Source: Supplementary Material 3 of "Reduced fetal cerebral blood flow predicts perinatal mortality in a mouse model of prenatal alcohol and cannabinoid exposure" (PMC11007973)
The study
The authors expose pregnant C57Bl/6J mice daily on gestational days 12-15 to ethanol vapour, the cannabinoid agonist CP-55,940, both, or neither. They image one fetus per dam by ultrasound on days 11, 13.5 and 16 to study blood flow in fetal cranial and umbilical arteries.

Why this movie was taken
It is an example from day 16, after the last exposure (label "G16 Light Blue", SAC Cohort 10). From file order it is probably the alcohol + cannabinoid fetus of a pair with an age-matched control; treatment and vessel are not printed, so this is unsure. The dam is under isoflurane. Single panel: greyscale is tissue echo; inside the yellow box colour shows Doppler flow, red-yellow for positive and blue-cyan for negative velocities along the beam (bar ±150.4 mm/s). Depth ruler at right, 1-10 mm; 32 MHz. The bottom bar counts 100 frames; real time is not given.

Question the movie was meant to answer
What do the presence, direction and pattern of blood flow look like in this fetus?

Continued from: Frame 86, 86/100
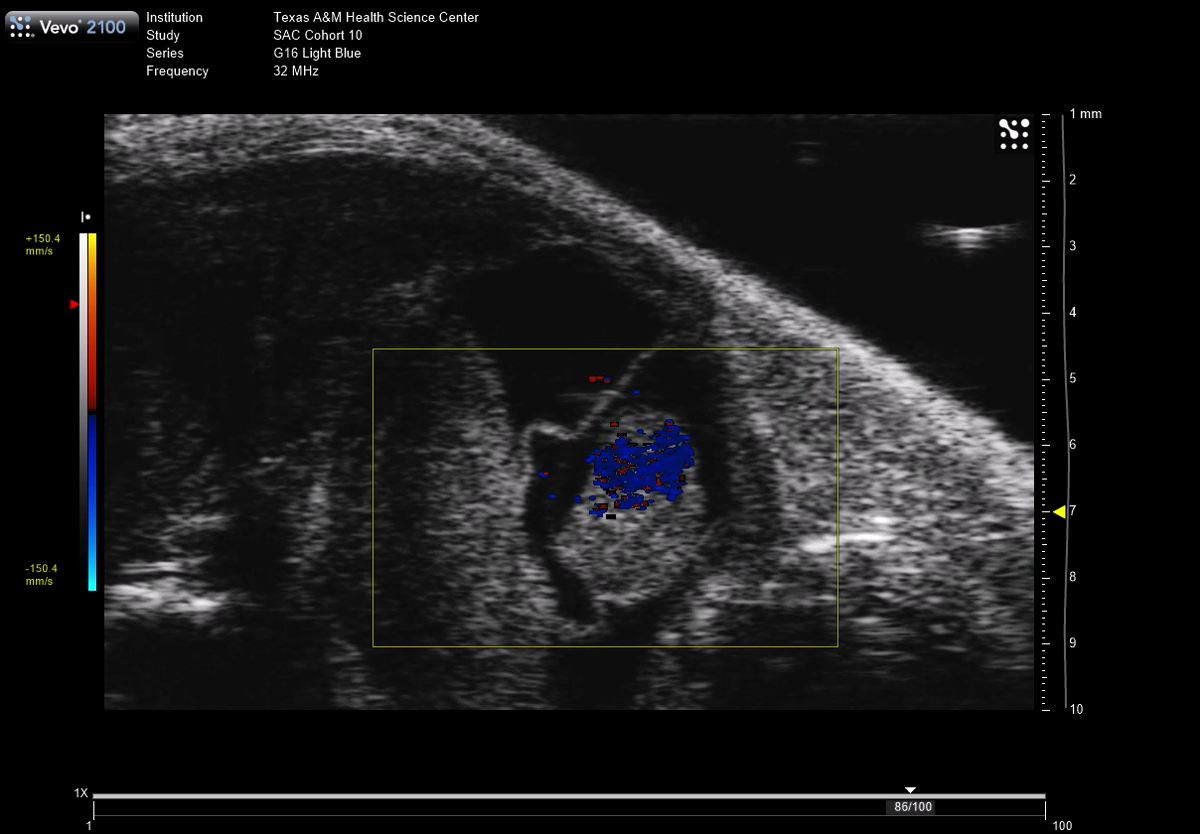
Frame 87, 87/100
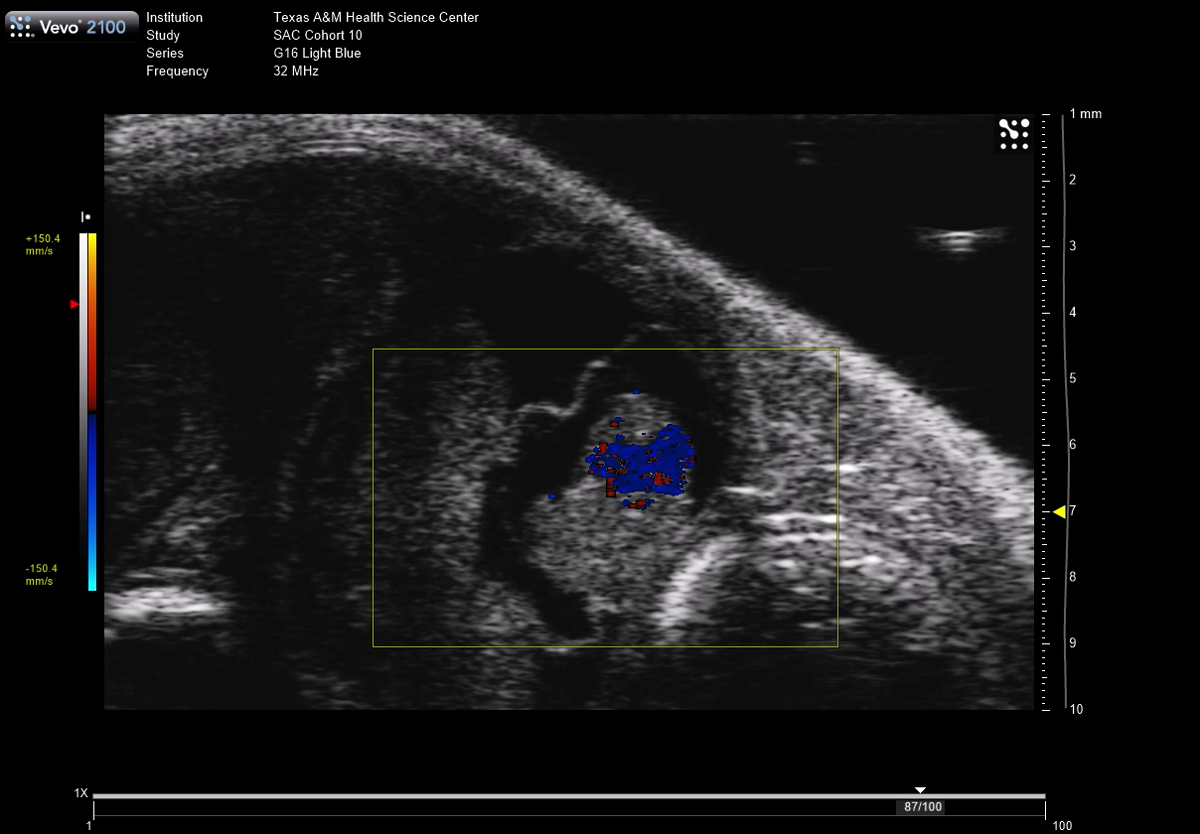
The dam's third breath is now rebounding in a single large step. Her flank sinks back, one limb of the dome returns as a strong curved echo with bright layers beside it, and the membrane folds closer to the lobe. This is nearly the picture at clock 54, arriving about 33 frames later. Together with the slightly earlier phase at clock 86, it puts the breathing interval between 32 and 33 frames. The lobe is again continuous with broader tissue beneath it, so its isolated oval outline was one cut through a larger body, probably part of the fetus or its placenta.

The Doppler core still registers as slow, mostly negative signal in a compact fill, with small positive patches along its margins. The lobe's tip rises by roughly 0.2 mm while the signal keeps its depth, so it again fails to travel with its tissue as a vessel should. Most specks over the fluid vanish, as they did in the last rebound. The edge cluster has not returned, and nothing pulse-like appears.

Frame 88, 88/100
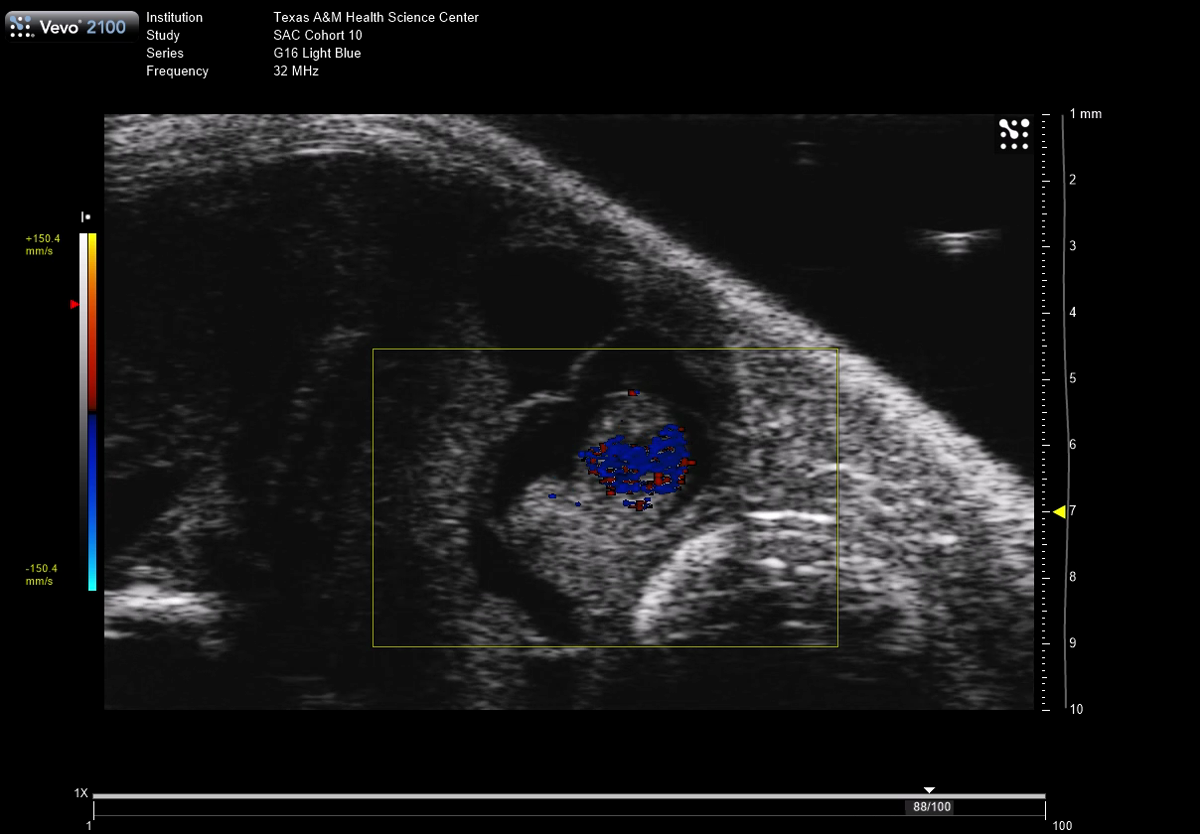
The dam is relaxing from her third breath, and the conceptus slides back with her while this return is still fast. The dome's near limb moves sideways by roughly 0.3-0.5 mm in one step and now curves up toward its crown, while a faint far limb begins to reappear, as expected if a rounded reflector is re-entering the plane. The membrane loses its folded step and spreads into a smoother arc over the lobe, and the waist and fluid notch return. These changes repeat the early settling of the previous breaths, so the dam's relaxation again carries the uterus along much the same path.

The lobe's core keeps its slow, mostly negative Doppler signal, but the fill is slightly more broken, with more positive specks along its lower and outer margins. That loosening also accompanied the earlier returns, so changing plane position or tissue motion explains it better than a heartbeat. The signal hardly follows the sliding tissue, so carry-over remains possible. Two or three negative specks near the waist are too few to mark the edge cluster's return.

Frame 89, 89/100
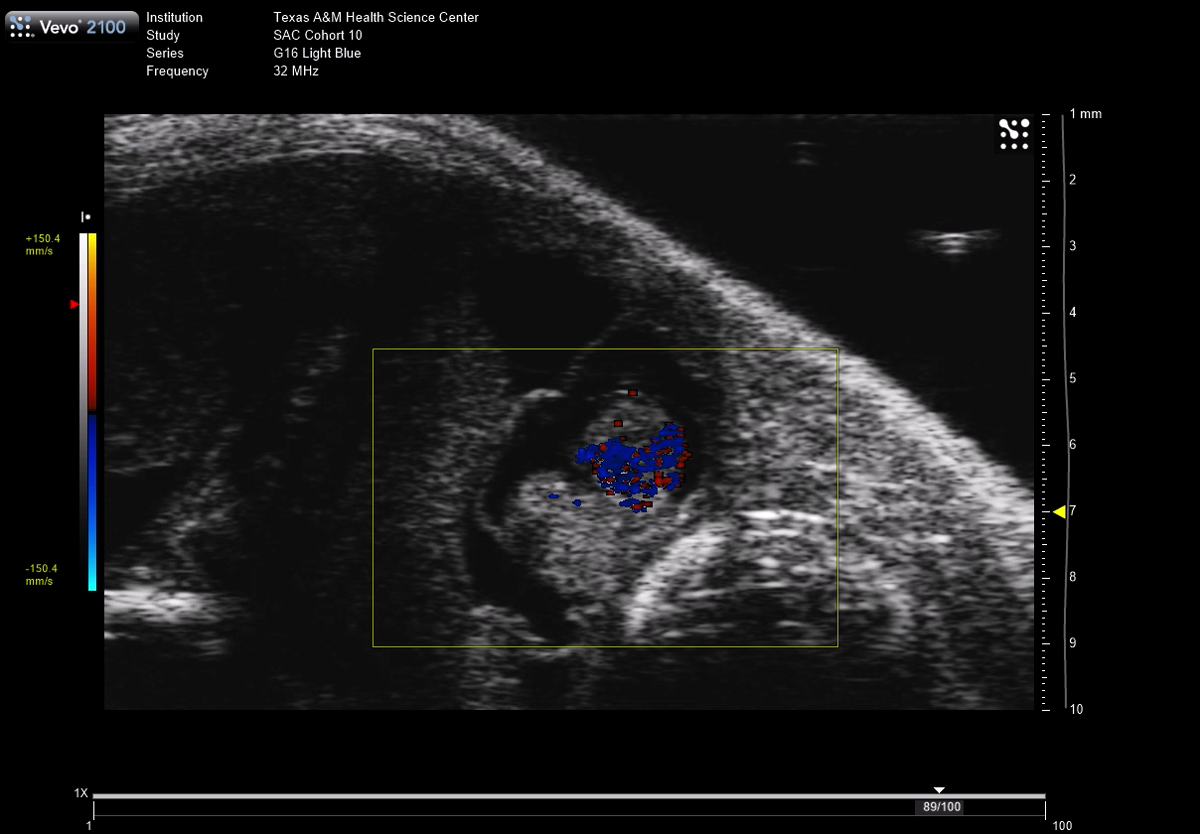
The dam is still relaxing from her third breath, but the return is now slowing: the dome slides only about 0.1-0.2 mm, clearly less than in the step before. Its far limb comes back into view, so near limb, crown and far limb now outline one rounded section about 4 mm across, which could be fetal skull or trunk or a maternal structure. The membrane's upper strand fades while the lower part stays sharp, as in both earlier returns, probably because the thin sheet tilts out of plane.

The lobe's core keeps its slow, mostly negative Doppler signal, but more positive specks break it up, especially along the outer and lower margins. This loosening has now accompanied all three returns, so it follows the breath and not a heartbeat. The signal still reaches into the fluid notch at the waist, where carry-over is likely. The two negative specks nearby hold their positions but have not grown into a cluster, so the edge cluster has not returned.

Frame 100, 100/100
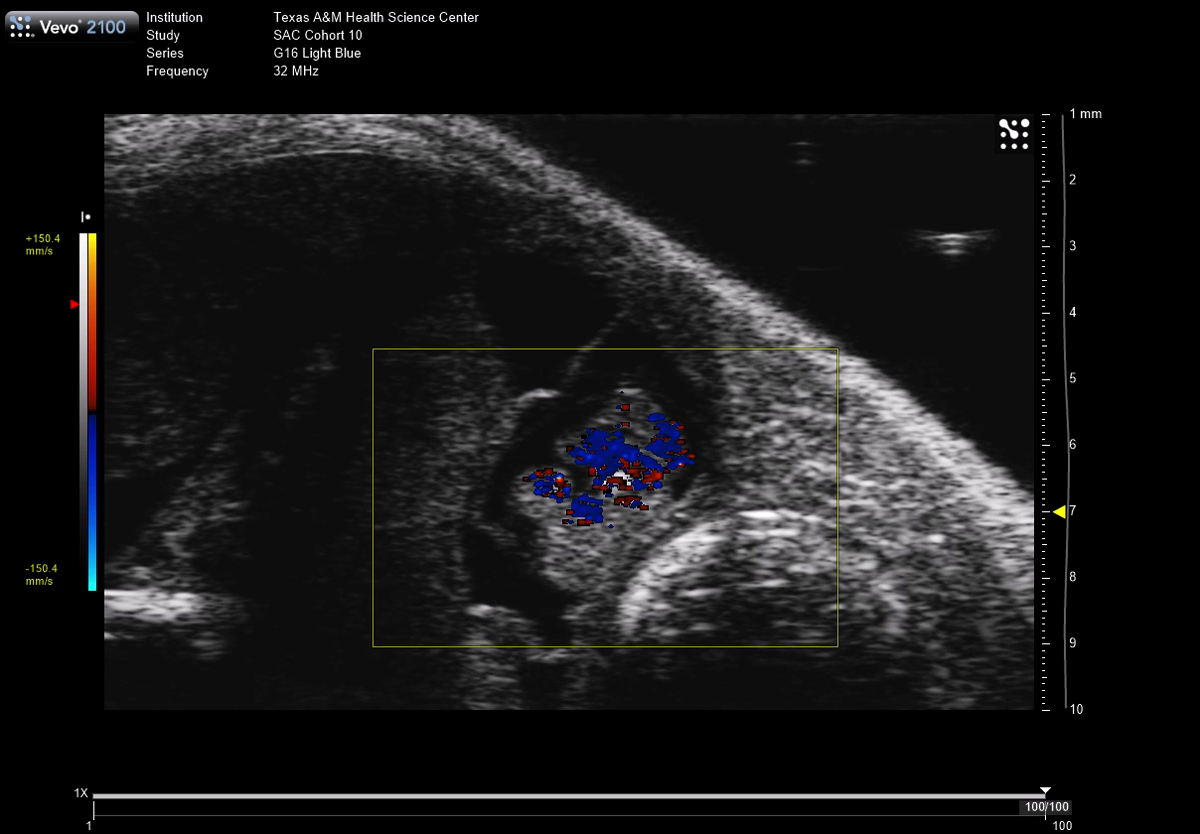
The dam finishes her third breath, and the conceptus returns to rest: the dome hardly moves and the membrane's upper strand is back in plane. The Doppler signal reappears in the deeper patch first, then in the edge cluster, and both grow as the tissue steadies. The deeper patch becomes compact and almost wholly negative, so it is the best remaining candidate for a small vessel with very slow flow. The edge cluster's third return, mixed but more negative by the end, confirms that its source sits in tissue that leaves and re-enters the plane.

The core keeps its slow negative signal, while positive patches gather around the returning reflector, as after both earlier breaths. Breathing position therefore largely governs when they appear.

Overall, this movie shows persistent low-velocity Doppler signal that never pulses, even while the anatomy is still, and that changes mainly with the dam's breathing. With a pulsed-wave recording from this lobe that also lacks a beat, the likeliest reading is that no normal arterial circulation is present here. Whether the fetus has died, or the plane simply misses its heart and main vessels, remains unresolved, as does any drug effect.

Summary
In a living fetus the heart supplies the head and placenta in pulses, while the dam's breathing moves the uterus through the ultrasound plane. Here only the breathing is evident. From clock 1 to 100, a low-velocity, mainly negative Doppler signal stayed in the core of a rounded tissue lobe without ever pulsing. A pulsed-wave recording with the same fetus label, gated in this lobe, also shows no heartbeat, only a band near zero velocity with brief bursts that match slow breaths. Blood flow is therefore not established, and normal arterial flow is unlikely.

The dam probably took three breaths, beginning near clocks 19, 51 and 83 and peaking near 21, 53 and 85. Each displaced the lobe, membrane and bright dome, then let them settle back to nearly the same position (rest at about 38-50, 70-82 and 100). Mixed-sign signal at the lobe's edge disappeared during each excursion and returned with the tissue. Positive patches around a bright reflector also followed breathing position, but not exactly. The lobe is probably fetal or placental tissue; the dome lies across fluid from it and may belong to a neighbouring fetus or the dam.

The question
The movie gives little evidence of blood flow. The signal is present in every frame and mainly negative, but it forms ragged patches rather than vessels, stays mostly below about 10 mm/s along the beam, hardly follows the tissue when the uterus shifts, and lies partly over fluid during breaths. In the still frames (1-18, 29-49, 61-82) the core's area varies at heartbeat rates by no more than about 3%, no more than chance flicker. In a comparison day 16 fetus from another cohort, tube-like vessels pulse about every eight frames by tens of percent, and its cranial artery reaches about 100 mm/s in each beat. Direction here therefore probably says little about circulation. Very slow or oblique flow outside the pulsed-wave gate is not excluded. This one fetus, with uncertain treatment, cannot show that drugs caused the difference.

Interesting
First, circulation may have failed in this fetus. Confidence is high that no pulse is seen in this plane and moderate that arterial flow is absent. A solid lobe about 2.4 by 3 mm beside a folded membrane would fit a failing conceptus; in untreated mice, resorbing embryos at earlier stages lose their heartbeat and fluid and show a folded yolk sac (PMC4037759). Confidence in fetal death is low to moderate, because the heart was not imaged. Scanning the heart, cord and a littermate, then examining the conceptus, would test it.

Second, colour can appear without convincing flow. Specks arise at the dam's skin (clock 54) and over fluid (clocks 52 and 86), and the core stays put while tissue slides. Confidence is high that motion or averaging contributes. Repeating the scan with a higher wall filter, no averaging and a dead fetus as control would show how much signal remains.

Third, the dam breathes slowly, about once every 1.8-1.9 s if the companion recording is representative, and each breath carries the edge cluster out of view. A comparison dam breathed at a similar 34 per minute, so anaesthesia is a sufficient explanation. Breath-gated measurements would prevent this bias.

